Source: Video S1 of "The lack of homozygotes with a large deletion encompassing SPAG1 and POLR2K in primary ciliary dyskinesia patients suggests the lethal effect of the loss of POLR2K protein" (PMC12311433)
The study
SPAG1 is a gene mutated in primary ciliary dyskinesia, an inherited disorder of motile cilia. One patient deletion removes parts of both SPAG1 and the neighbouring gene POLR2K. The authors silence each gene's counterpart in the flatworm Schmidtea mediterranea by feeding double-stranded RNA (dsRNA), and study POLR2K in human cells as well.

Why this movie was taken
Videos S1 and S2 accompany the comparison of locomotion between control worms (dsRNA against eGFP) and Smed-spag1 knockdown worms. S1 is probably the control, but neither the caption nor the frames say so, so the treatment is not certain. The worms move using motile cilia covering their ventral side. Single panel: one dark worm on a bright background, with no fluorescent marker evident and no label. Locomotion speed in the paper was measured on day 2 after the last dsRNA dose; the movie is probably from then. Frame interval and scale are not given.

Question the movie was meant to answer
How does a worm in this experiment move across the field, in speed, path and body shape?

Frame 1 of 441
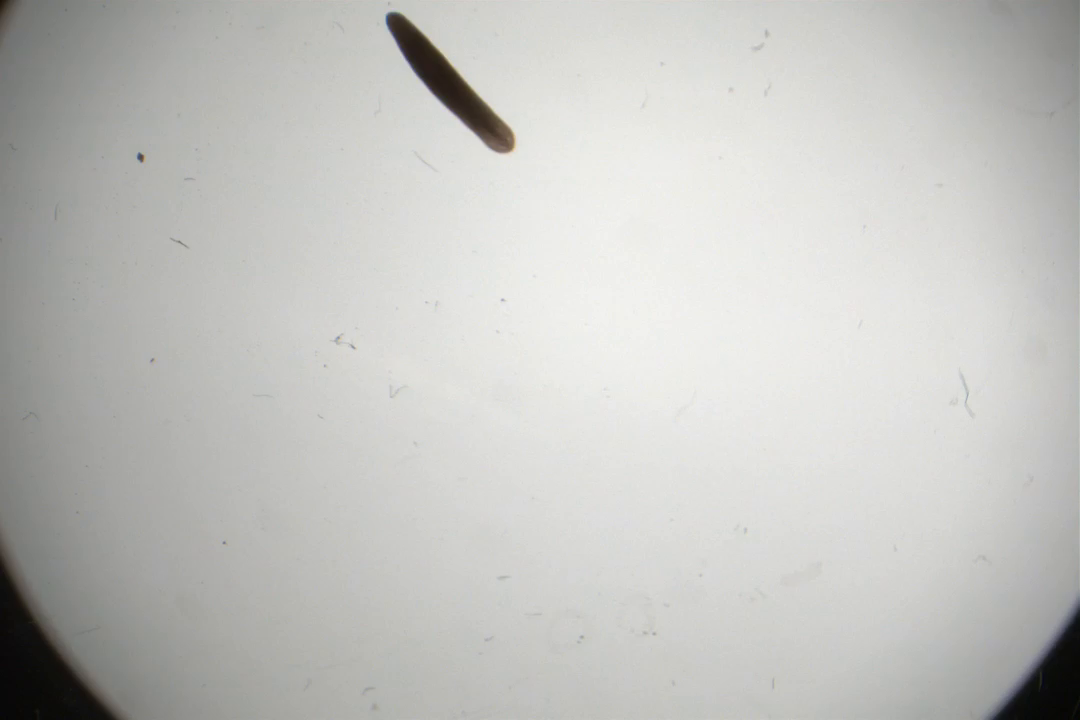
A planarian glides on a carpet of motile cilia borne by its ventral epidermal cells, which beat into a thin layer of secreted mucus against the dish. In each cilium, dynein arms slide the axonemal microtubules to produce the beat. SPAG1 is known from other work to help assemble those dynein motors in the cytoplasm before they enter the cilium, so losing it should leave cilia that are present but beat poorly. Body-wall muscle normally steers and sets posture while the cilia supply the thrust. In other planarian studies, worms with failing cilia fall back on muscle and inch along, with waves of contraction and bulging along the body. The test here is therefore which motor carries this worm, probably an eGFP dsRNA control, though that is not confirmed.

At the start the worm is extended and nearly straight, with smooth, even flanks and no constrictions, so its muscle is holding a relaxed, elongated posture compatible with gliding. Its pigmented, thick tissue blocks the transmitted light, except at one blunt, paler end that is probably the head; the eyespots are not clearly resolved. One frame cannot show ciliary beating, direction or speed, and an inching worm between contractions could look the same.

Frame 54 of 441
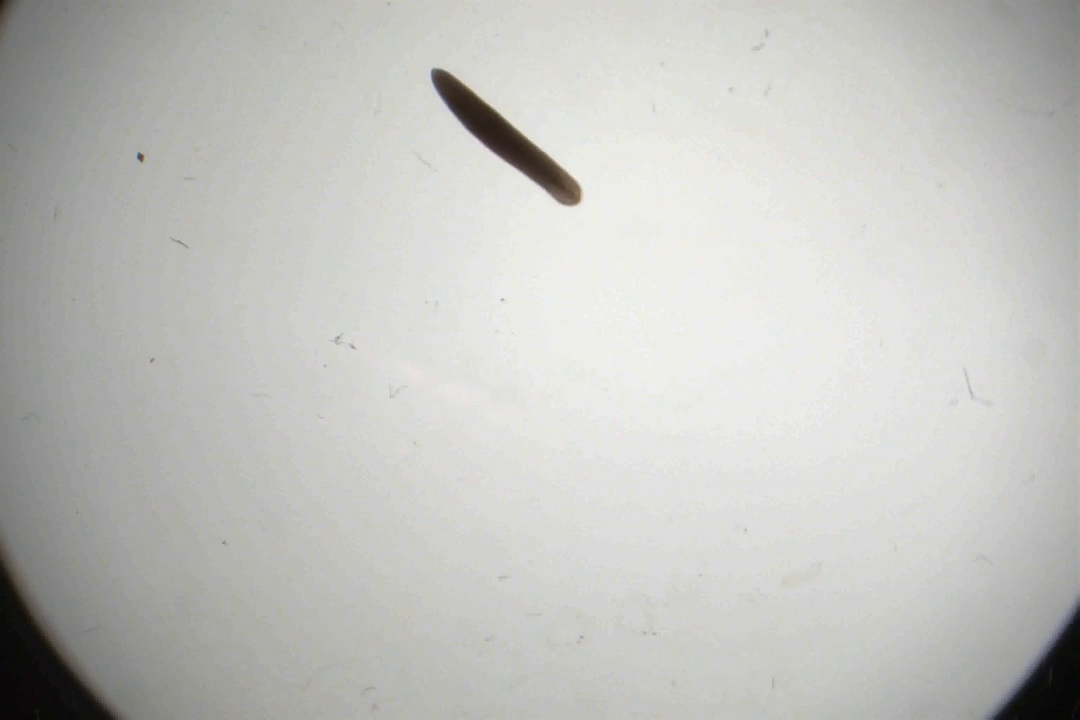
The worm is now gliding forward, and its ventral cilia are probably supplying the thrust. The paler end leads throughout, which strengthens its identification as the head, and it advances by roughly half a body length while the tail follows by about two-fifths. No constriction or bulge travels along the body and no cycle of shortening and stretching appears, as would be expected of muscle-driven inching. Many cilia beating out of phase with one another would sum to this kind of near-continuous push.

Muscle is still active in posture. The body lengthens steadily by about 8%, yet its mean width barely falls, so its outline area grows by about 7%. Longitudinal muscle is probably relaxing while the body flattens; circular muscle squeezing it thinner would have narrowed it more. The head, already bent slightly to one side, keeps a nearly constant heading while the trunk swings about 7 degrees into line behind it. This favours working cilia and fits a control worm, but beating itself is not resolved, and without a time scale the speed cannot be judged normal.

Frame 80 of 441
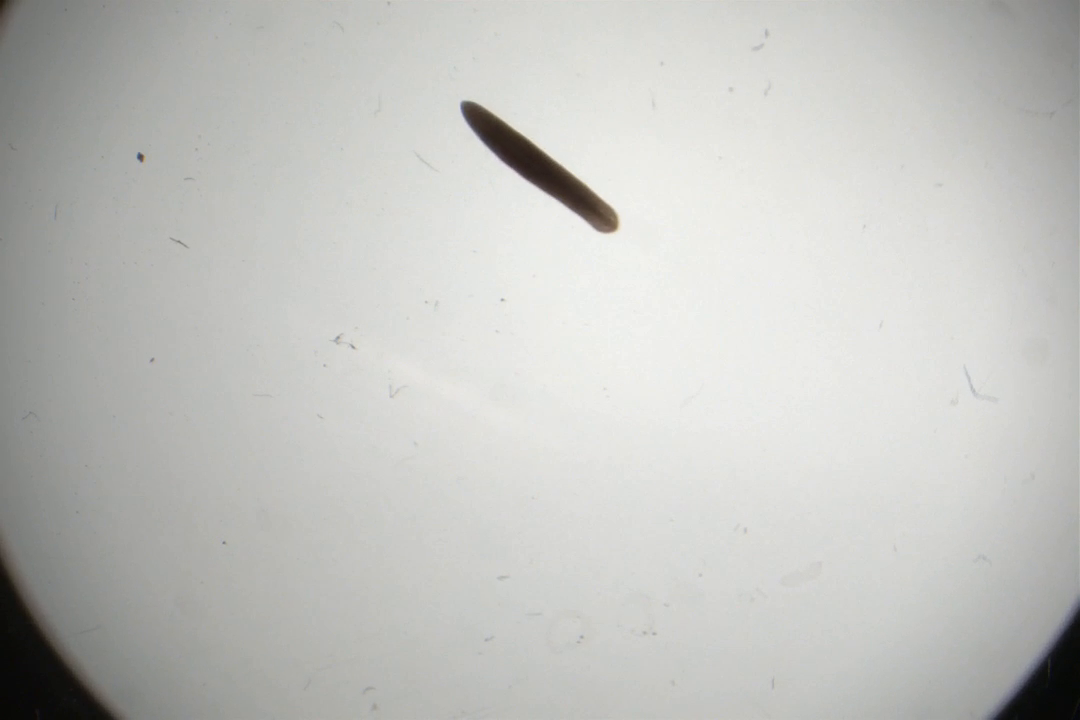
The planarian keeps gliding at about the same pace, so whatever drives it is delivering sustained thrust. Head and tail each advance by between a fifth and a quarter of a body length, a rate close to that of the previous interval, with no clear halt or surge. Lengthening has slowed to about 1%, near the measurement error, and no shortening follows it, so the earlier stretch was not the first half of an inching cycle. Inching should make head and tail advance alternately as the body shortens and extends. Their matched progress strengthens the case for ventral cilia as the main motor, although muscle ripples too small to see remain possible.

The bend that the worm started with is straightening out. The head holds the same course to within a couple of degrees, while the tail, still on the older heading, converges toward it and the body axis turns nearly 3 degrees to match. The longitudinal muscle on the two flanks is probably evening out as the trunk falls into line behind the head.

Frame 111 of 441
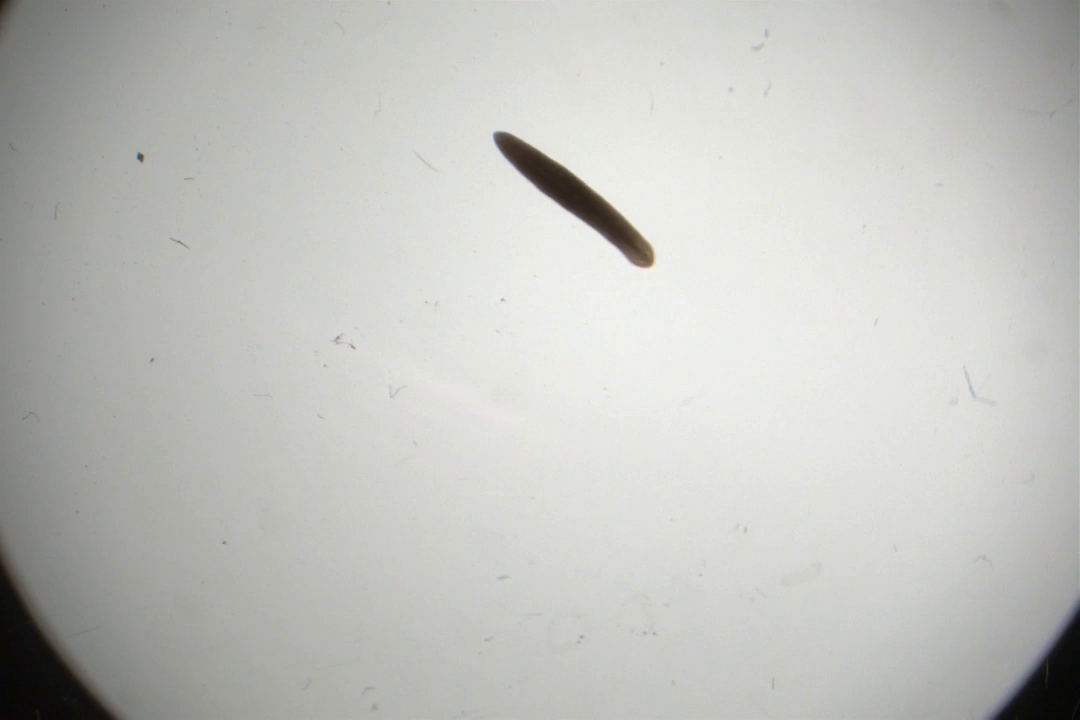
The planarian reverses its steering, and the head starts it. Having run slightly to one side since the start, the front now bends toward the opposite flank: the head's course shifts by about 6 degrees while the tail is still swinging the old way, and the overall body axis hardly rotates because the two ends cancel. Longitudinal muscle near the head is probably shortening a little on the new concave flank, before the trunk has taken up the curve.

The glide does not change with the steering. Head and tail each advance by nearly a quarter of a body length at about the earlier pace. The apparent slowing over the first ten frames is not a pause in the cilia, because the file shows each exposure for about six or seven frames and then steps. The body gains another 2 to 3% in length, continuing the slow elongation. Its flanks are faintly uneven, with slight narrowing behind the head, but no contraction wave travels along the trunk, which still favours ciliary thrust.

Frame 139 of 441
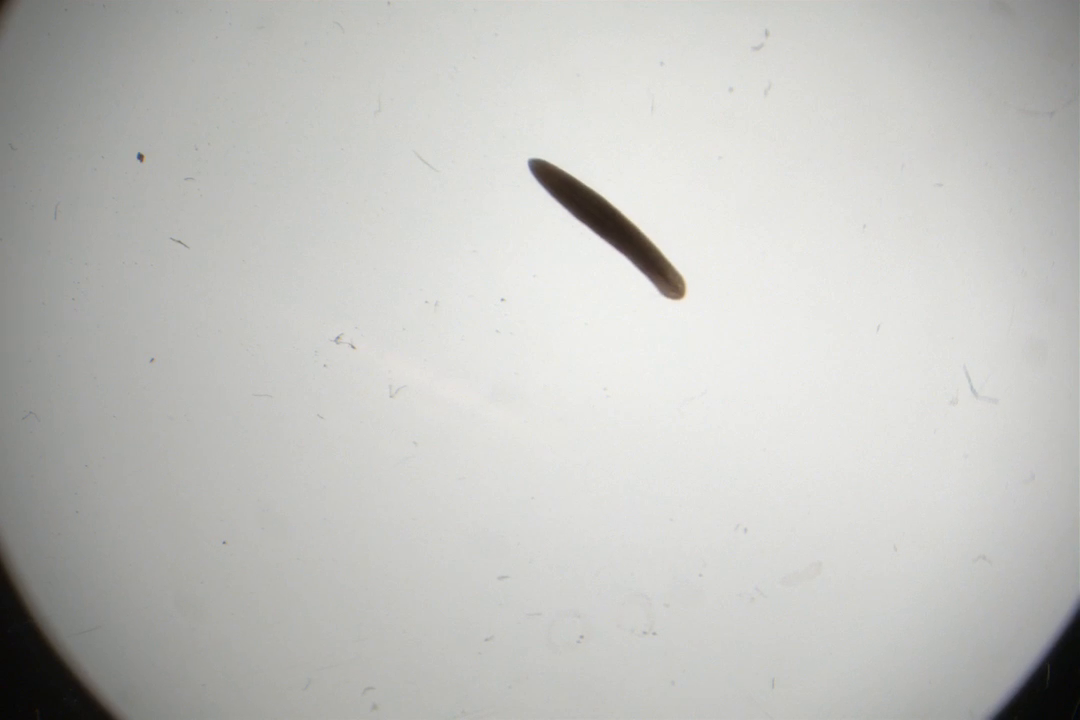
The planarian keeps gliding, head and tail each advancing by about a fifth of a body length while length stays the same within measurement error. That matched advance again fits many ventral cilia pushing together, with no visible alternation of stretch and shortening as in inching. Pace is unchanged from the earlier glide, and the distance covered from one fresh exposure to the next is almost identical, so thrust is steady.

Muscle is mainly shaping the course. The body settles into a shallow arc, the head travels about 8 degrees off the tail's path, and the axis rotates about 2 degrees to follow. Longitudinal fibres are probably a little shorter along the concave flank, most toward the head, where the curve is sharper than in the rear. The slight narrowing behind the head persists rather than travelling tailward, so it looks like held neck posture, not a propulsive wave.

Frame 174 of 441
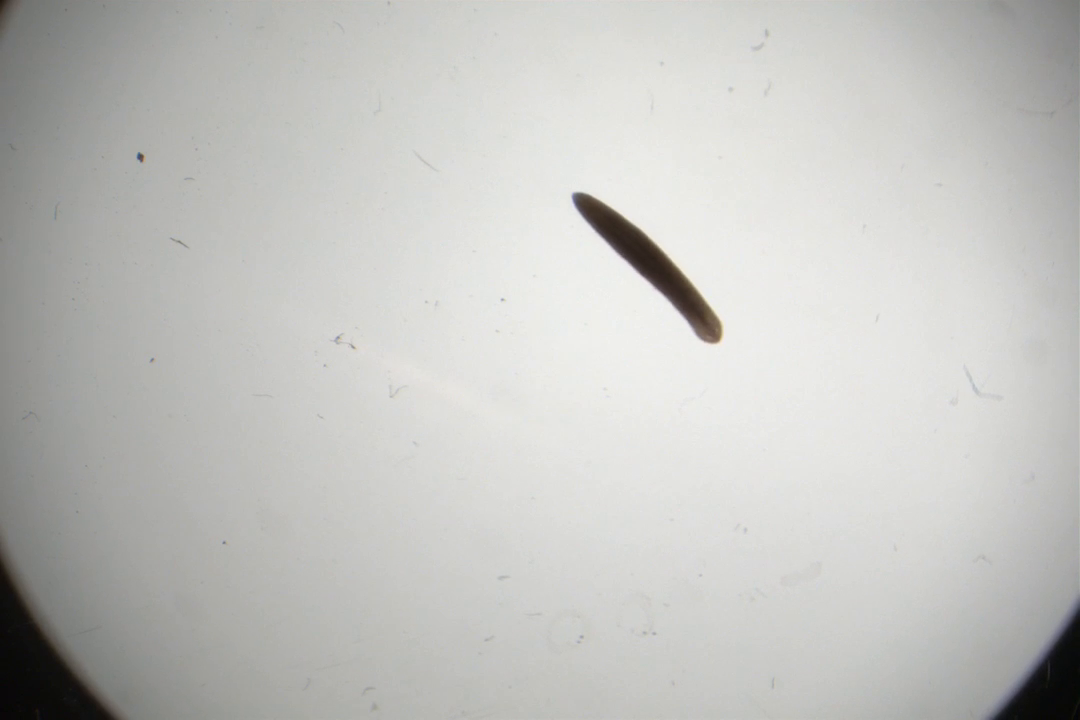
The planarian keeps gliding while slowly turning, so propulsion and steering still look separable. Head and tail each advance by a little over a quarter of a body length at an even pace, and length changes by less than 1%, again fitting thrust from ventral cilia all along the trunk rather than alternate stretch and pull.

The turn is now clearer: the head heads toward the concave flank, on a course 11 to 13 degrees off the tail's, and the body axis rotates by about 4 degrees. The front-to-rear bend nearly doubles, and almost all of it lies in the front half, while the rear stays close to straight. Longitudinal fibres on the concave side are probably holding slightly more tone toward the head, so the cilia drive the body along an arc. A dark midline wedge entering the paler head may be the front gut branch, but this is not resolved.

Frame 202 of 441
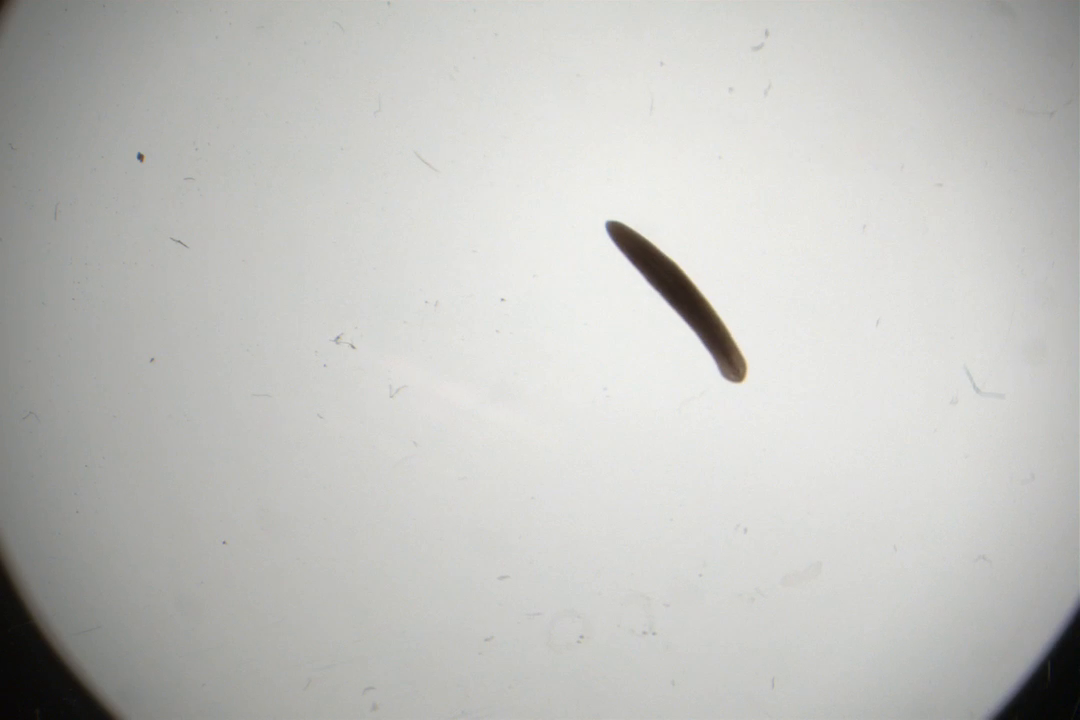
The planarian deepens its turn while gliding, its cilia driving a body whose bend spreads back from the head. Head and tail each advance by a little over a fifth of a body length with length gaining only about 1%, again without the stretch-and-pull expected of inching. The head's course is now roughly 16 to 20 degrees off the tail's, and the body axis rotates about 4 degrees more toward the concave flank. The curve, earlier confined to the front half, now reaches further toward the rear, as if the trunk takes up the bend as it reaches the ground where the head turned. Higher longitudinal muscle tone on the concave flank, set first near the head, is the likeliest cause, although a left-right difference in ciliary thrust is not excluded.

The dark wedge keeps its place in the paler head as the worm moves, so it belongs to the body; the single anterior gut branch remains a reasonable guess.

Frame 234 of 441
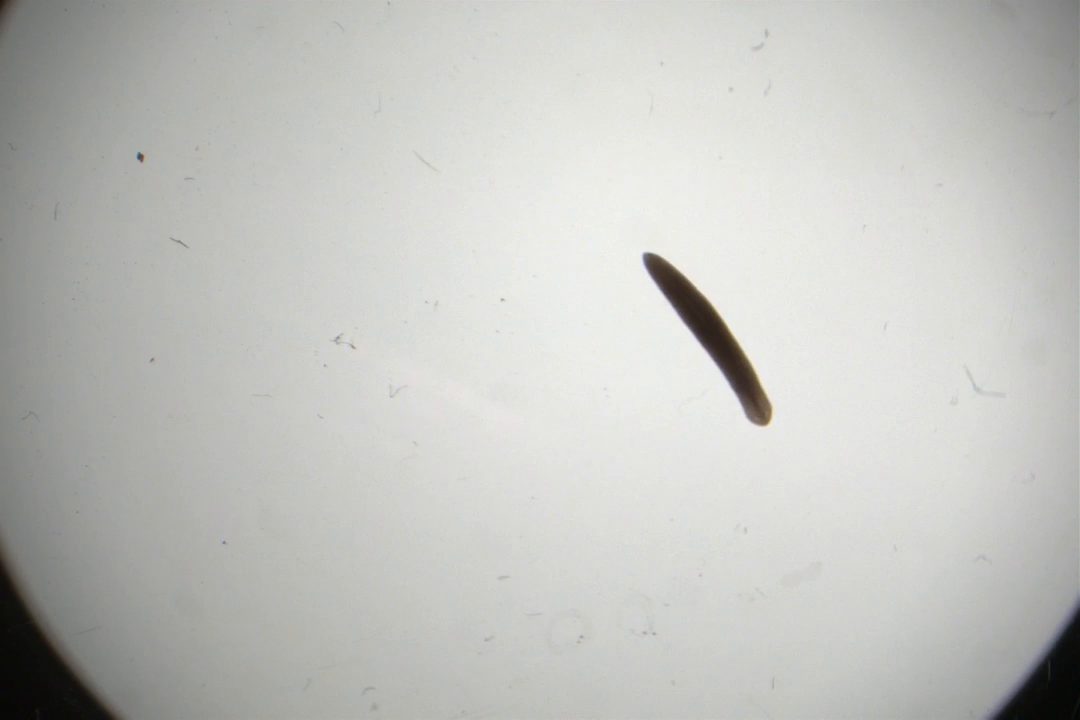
The planarian holds its turn at a nearly constant rate, as expected if steady ciliary thrust drives a body that muscle keeps in a shallow bend. Head and tail each advance by just under a quarter of a body length while length stays unchanged within measurement error. The body axis rotates about 5 degrees more toward the concave flank. That is close to 21 degrees per body length travelled, the same as in the last interval and up from about 14 before it, giving an arc with a radius a little under three body lengths. A tonic difference in longitudinal muscle probably sets this curve, since separate contractions should turn the worm in bursts. Whether the worm is responding to light or another cue cannot be told.

The slight neck behind the broader head stays in place, no contraction wave is visible, and the pace is that of the earlier glide. The tail slides along almost exactly the ground the head crossed about 100 frames before, so the rear follows the front instead of being swung sideways.

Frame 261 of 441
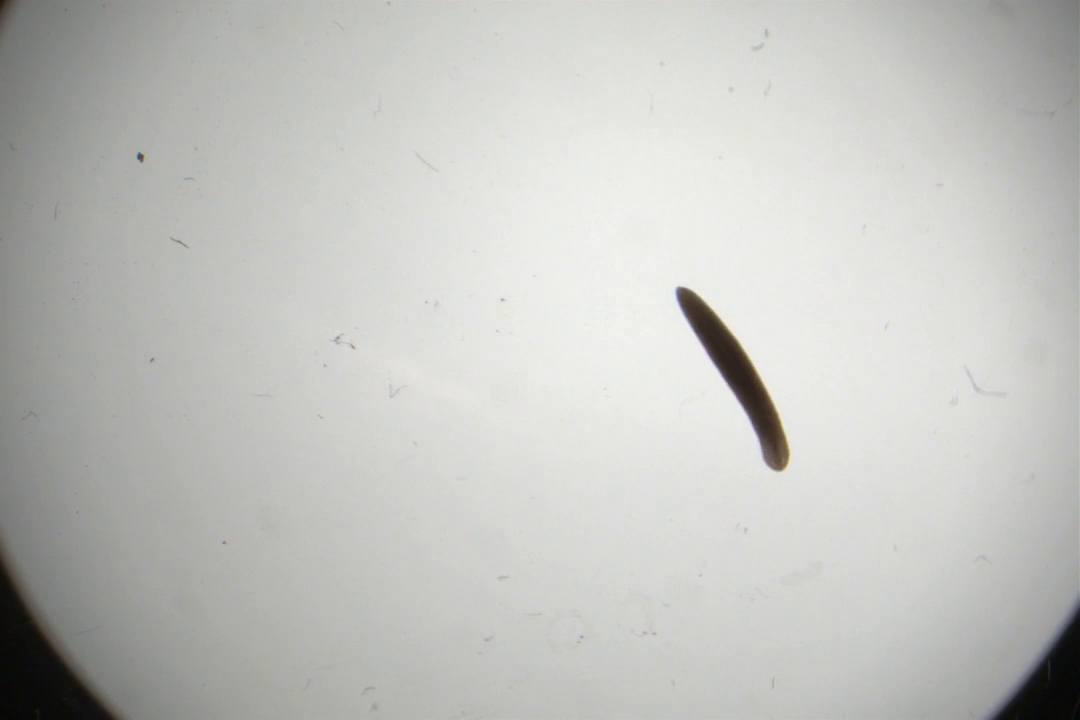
The planarian tightens its turn slightly while its glide continues, probably because longitudinal muscle shortens further on the concave flank, most of all just behind the head. Head and tail each advance by a little under a quarter of a body length. The front of the body now points about 10 degrees further into the turn than at the start of the interval, while the rear has turned by only about half as much. The body axis rotates 5 to 6 degrees, so the arc's radius shrinks to about two and a half body lengths. The concave flank dips more clearly behind the head, consistent with steering led by neck muscle, perhaps biased by unequal output from the brain and ventral nerve cords.

The length stays unchanged within measurement error and pace does not fall as the bend sharpens, so propulsion still looks ciliary rather than inching, and muscle seems able to change the course without changing the thrust.

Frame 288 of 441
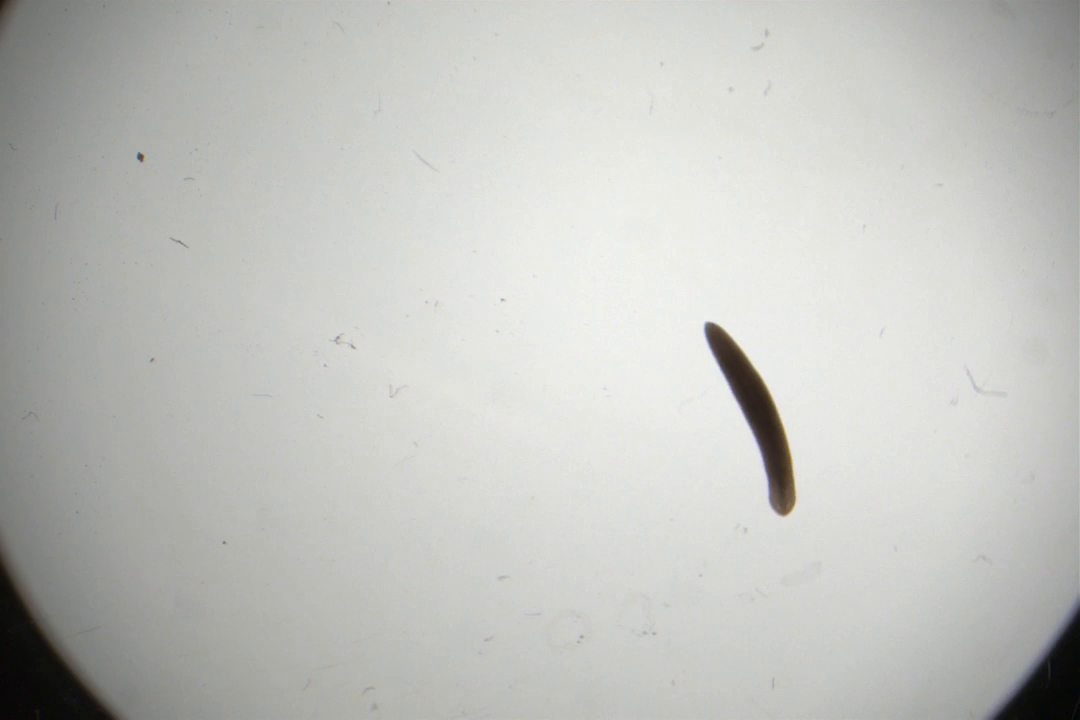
The planarian turns more sharply while its glide continues, as expected if ventral cilia push along the whole body while longitudinal muscle bends it. Head and tail each advance by a little over a fifth of a body length and length stays unchanged within measurement error. The axis rotates 7 to 8 degrees, or about 35 degrees per body length, the fastest turning so far, and the arc's radius falls to about one and a half body lengths. The head's course is now about 30 degrees off the tail's, which suggests that the sharper muscle tone seen near the neck is now bending more of the trunk.

The bend is spread over the front half and mid-body, and the tail slides along ground the front of the body crossed earlier. The trunk is probably following the course set by the head. This change of posture is not accompanied by any pinching or shortening that would suggest a propulsive wave, and the pace is unchanged.

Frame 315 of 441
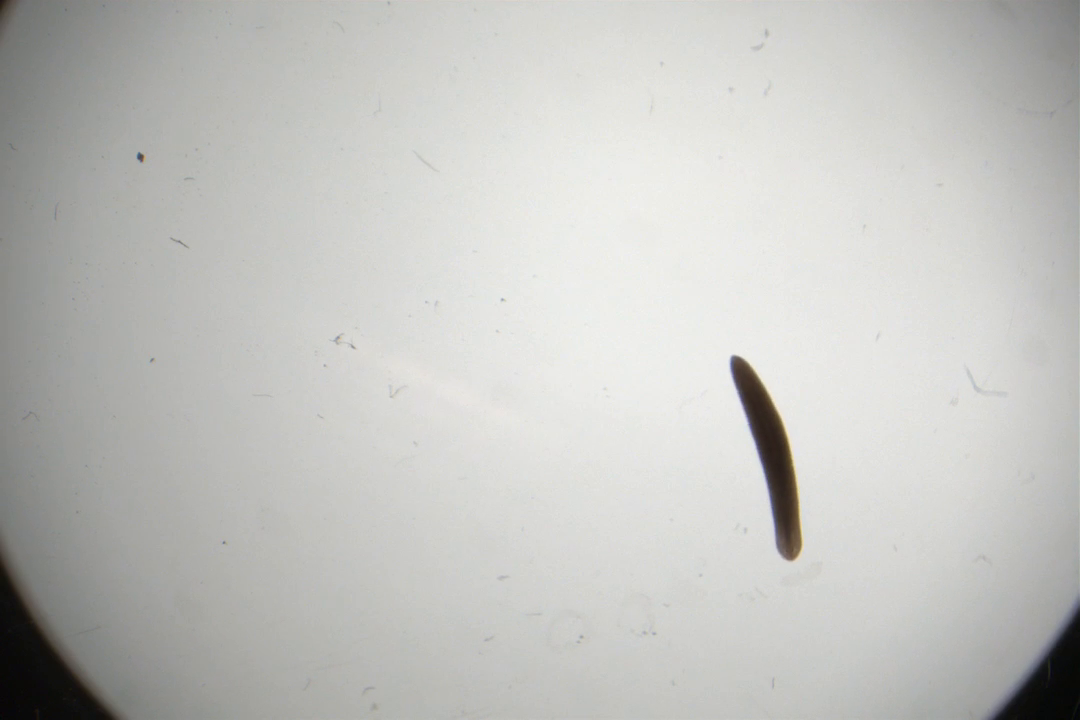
The planarian keeps gliding along its turn, but its bend begins to ease, probably because the longitudinal muscle on the concave flank is relaxing a little, most clearly toward the head. The concave dip behind the head is shallower and the front half looks straighter. Head and tail are about 2 to 3% farther apart; straightening can explain part of this, and the rest is within measurement error.

Head and tail each advance by a little over a fifth of a body length, so thrust stays even along the body, as expected of ventral cilia. The body axis still rotates about 6 degrees, and the tail's course remains nearly 30 degrees off the head's. That lag makes sense if the trunk is still swinging through a curve the head is starting to leave. If the muscle keeps relaxing, the path should soon straighten.

The worm is practically identical from frame 288 to 293 and advances less than expected from 301 to 311 without any contraction, again fitting repeated video frames.

